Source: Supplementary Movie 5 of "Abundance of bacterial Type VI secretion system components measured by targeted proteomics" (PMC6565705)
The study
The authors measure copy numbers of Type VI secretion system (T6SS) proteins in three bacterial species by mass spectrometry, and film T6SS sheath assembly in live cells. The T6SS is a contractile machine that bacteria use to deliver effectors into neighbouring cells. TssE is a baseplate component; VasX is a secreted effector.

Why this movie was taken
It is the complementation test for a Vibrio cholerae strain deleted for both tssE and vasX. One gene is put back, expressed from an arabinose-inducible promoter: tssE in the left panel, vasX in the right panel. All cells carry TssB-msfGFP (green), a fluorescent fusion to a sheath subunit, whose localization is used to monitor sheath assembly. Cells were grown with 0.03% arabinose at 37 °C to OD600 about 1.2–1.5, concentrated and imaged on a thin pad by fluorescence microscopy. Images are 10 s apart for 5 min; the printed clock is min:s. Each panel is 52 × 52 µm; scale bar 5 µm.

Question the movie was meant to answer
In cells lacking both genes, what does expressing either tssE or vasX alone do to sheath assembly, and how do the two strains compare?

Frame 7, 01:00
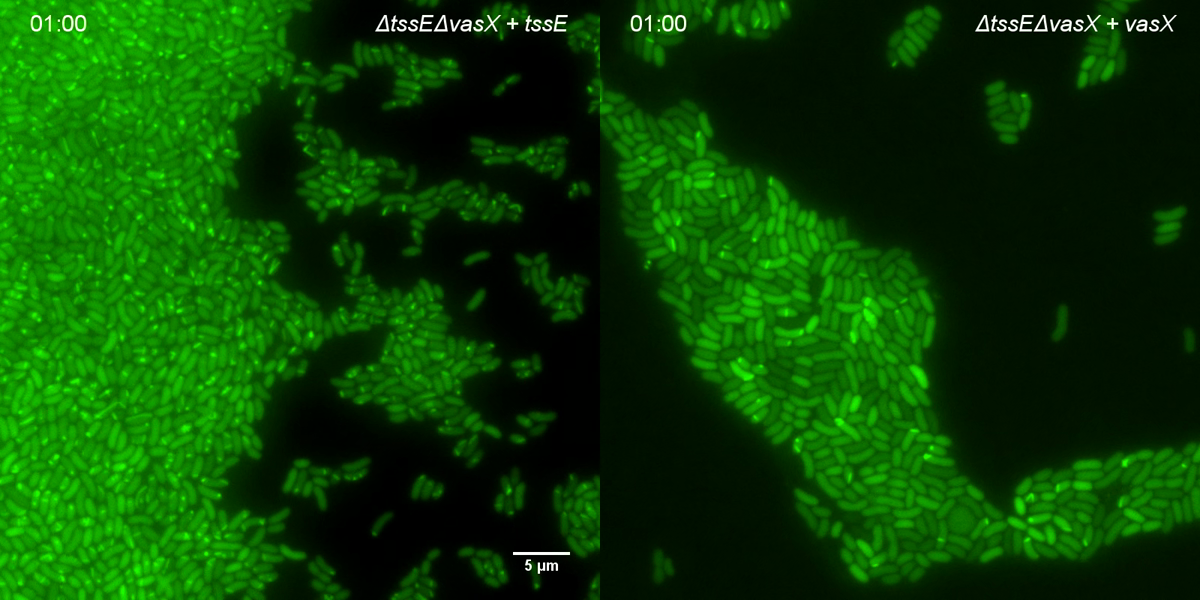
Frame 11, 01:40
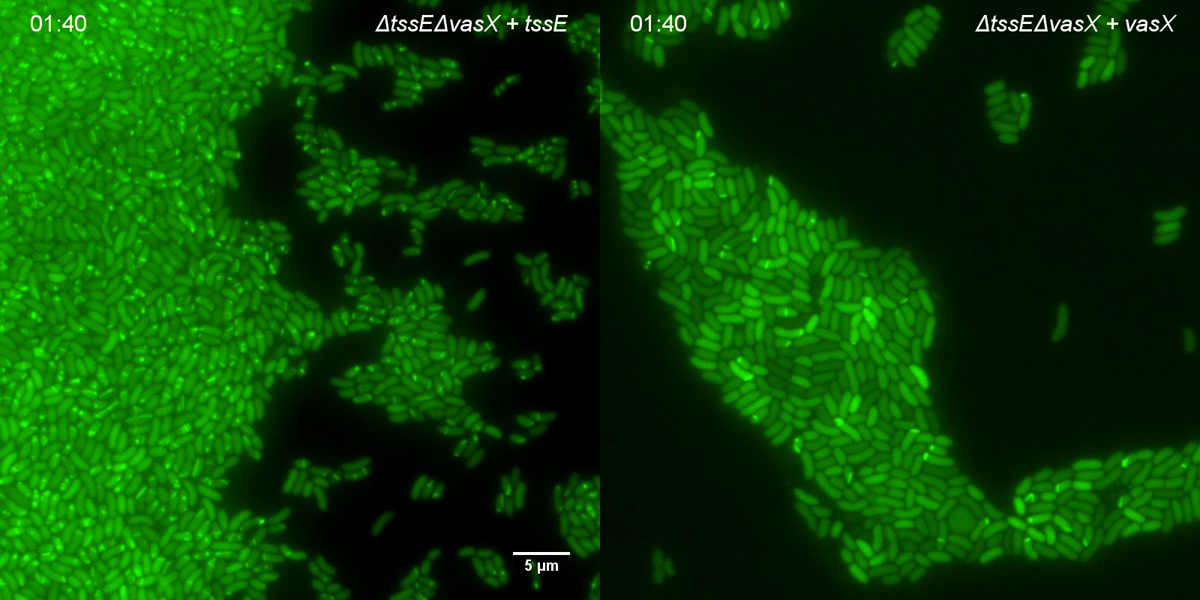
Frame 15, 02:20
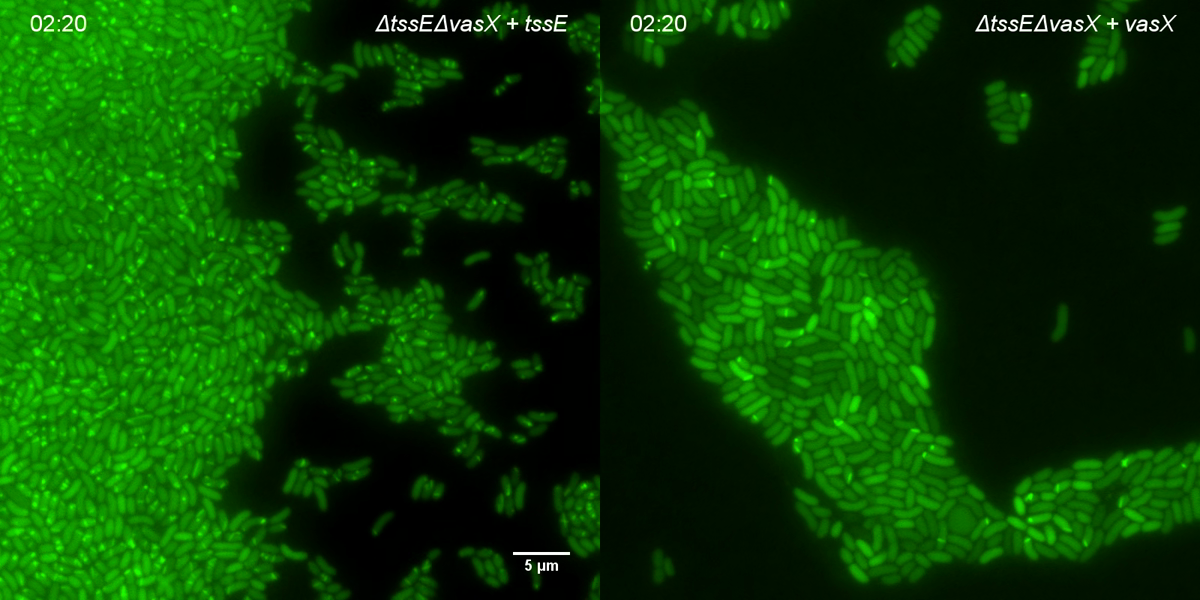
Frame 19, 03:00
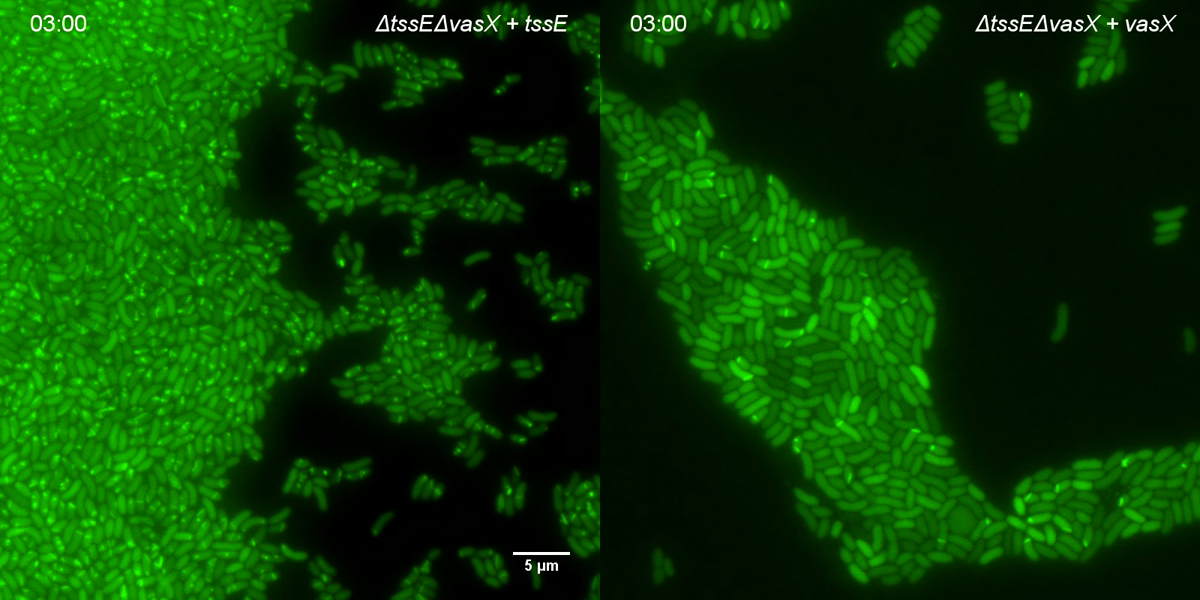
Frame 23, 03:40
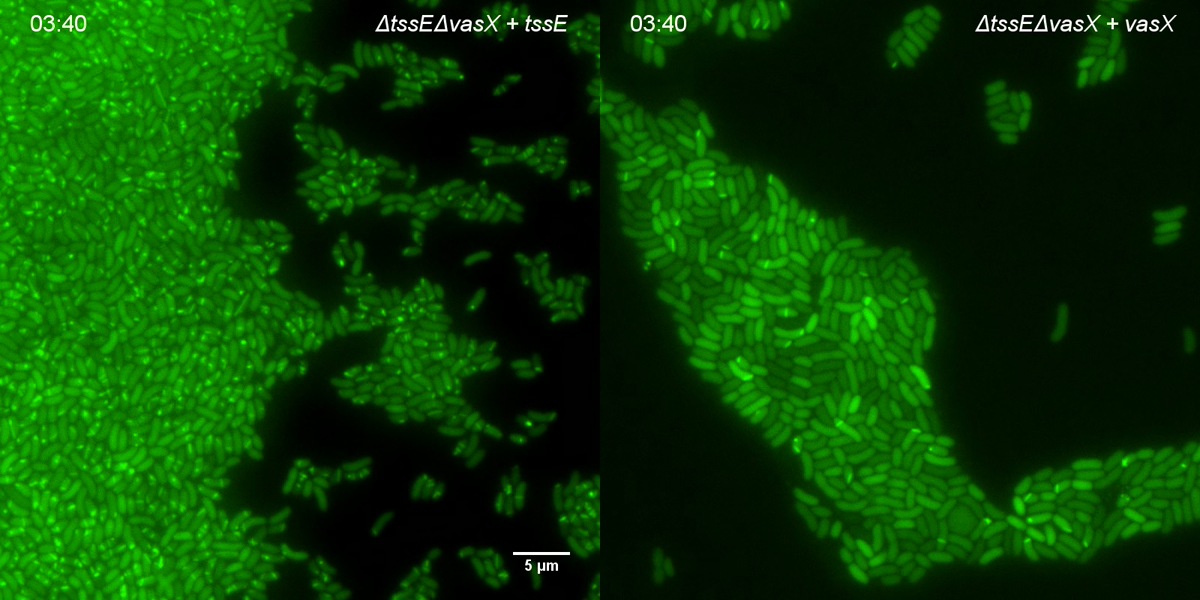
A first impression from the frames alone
A few cells polymerise and lose TssB without TssE when VasX is present. The frames show a bar forming across one cell at 00:40 to 00:50, turning compact at 01:00 and fading by about 01:30. New spots appear in other cells at 01:10, 02:20, 03:40, 04:30 and 05:00. TssE is generally regarded as a core baseplate part, so leaky assembly is unexpected. My notes record no changing spots in the separately filmed double mutant, so an effector may take over part of an assembly role, perhaps by stabilising the loaded spike. That role is inference, and rare events make a zero count in one field weak evidence.

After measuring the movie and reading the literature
A toxin permits rare secretion-harpoon assembly without TssE
In one filmed field, cholera bacteria lacking a core base part of their molecular harpoon still build and fire a few harpoons when the toxin VasX is put back, while almost none are seen when both are missing, as the authors already reported and counted.

First, what is missing. No movie shows the double mutant labelled with empty vector, a vasX dose series or toxin-dead VasX, and the vasX-restored strain was filmed once. The cause can be judged only from related strains.

The observation holds. In 913 µm² of vasX-restored cells a step detector finds 23 sites of sudden change. By eye, 19 of 23 are convincing: 8 assemble a sheath during the film and 11 are changes, mostly contraction, in a structure already there; 4 are unclear. One cell runs the whole cycle from frames 4 to 10 and is probably the reader's cell. Twelve of the 19 end in loss. Thus 'new spots' overstates new assembly. The field is steady, with drift at most 0.2 px.

The double mutant shows 1 onset in 1421 µm² at OD 1.5 and none in 804 µm² at OD 0.6. Events copied in at full relative brightness are found 62/64 and 53/56 times, but at half brightness only 20/64 and 19/56. Bright events are truly rare there; dim ones cannot be ruled out. ΔtssE cells with their own VasX give 53 sites in 2239 µm², the same density as the vasX panel. At OD 0.6 the comparison is 3 against 0, too few to decide.

Two counts limit the idea that VasX is special. ΔtssE cells also lacking vgrG1 or vgrG3 give 25 sites in 2317 µm² and 4 in 1090 µm², less than ΔtssE, although the detector works there (55/62, 52/59). They are single fields, and the authors report a similar frequency. A general role of spike cargo remains open. A later paper finds VasX binding TssF, TssK and TssA (PMC8668125). No movie shows whether VasX replaces TssE or helps load the spike.

The finding is not new. The source paper has a Results section on it, cites this movie, and prints no structures, 0.11 and 1.49 per cell. Its Discussion already offers VasX as a stand-in connector. I also viewed Supplementary Fig. 6 and searched the Reporting Summary.

A side idea, longer waiting before firing without TssE, is contradicted by wild type at OD 1.5 (91% of foci kept after 100 s) and by low persistence in the vgrG3 strain (58%, n=6), though 93-96% in the two main TssE-minus panels against 49% in the tssE panel points the other way. I give it about one in eight.

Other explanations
1. Double mutant undersampled: 0.07. For: dim events would be missed (20/64 found at half brightness). Against: larger area, 62/64 at full brightness, authors also see none.
2. Noise, focus, drift, compression: 0.02. For: 4/23 sites not convincing. Against: 19/23 last several frames or show ordered changes.
3. Static aggregates: some persistent foci probably are (67,893 never changes), but not the 12 sites that end in loss: 0.03.
4. Vector, arabinose or antibiotic effect: 0.05. For: no labelled empty-vector panel. Against: ΔtssE with its own vasX, not labelled as carrying a plasmid, has the same rate.
5. General effect of spike cargo, not special to VasX: 0.35. For: lower site counts in vgrG1 and vgrG3 double deletions, and effector binding to baseplate proteins. Against: those strains still assemble, the vasX one almost does not.
6. TssE from neighbours: not expected in a single-strain field; not tested.

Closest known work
PMC6565705 (opened, source; nearest): same finding, same movie, counts and the same speculation. Left as new: only that the visible 'new spots' mix 8 assemblies with 11 changes in existing structures, a detail of reading the movie.
PMC5797969 (opened, passages): ΔtssE assembly falls 140-fold; no VasX test.
PMC8668125 (opened, passages): VasX and TseL interact with TssF, TssK, TssA in V. cholerae, TssE inconclusive; no ΔtssE test of VasX.
PMC7545191 (opened, passages): in its strain no baseplate mutant, including ΔtssE, shows contractile sheath-tube assembly; differs from the residual assembly here.
The source paper's reference 53 (cited for residual assembly; the supplement's strain table cites Vettiger et al. 2016) was not found by search and not opened.

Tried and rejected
Deviation-from-median peaks: 260 positive, 235 negative, mostly bleaching and slow change. ΔtseL ΔtssE step count: drift gives 3101 onsets. Cell counting by maxima: 197 against 537 by area, so only per-area rates are used. Treating onsets as assemblies: only 8/23 sites assemble. My earlier statement that all three movies agree: narrowed, as Movie 3 has 3 against 0 and Movie 6 has reduced counts. My earlier 1-in-4 for the waiting-time idea: lowered because of WT OD 1.5 and the vgrG strains.

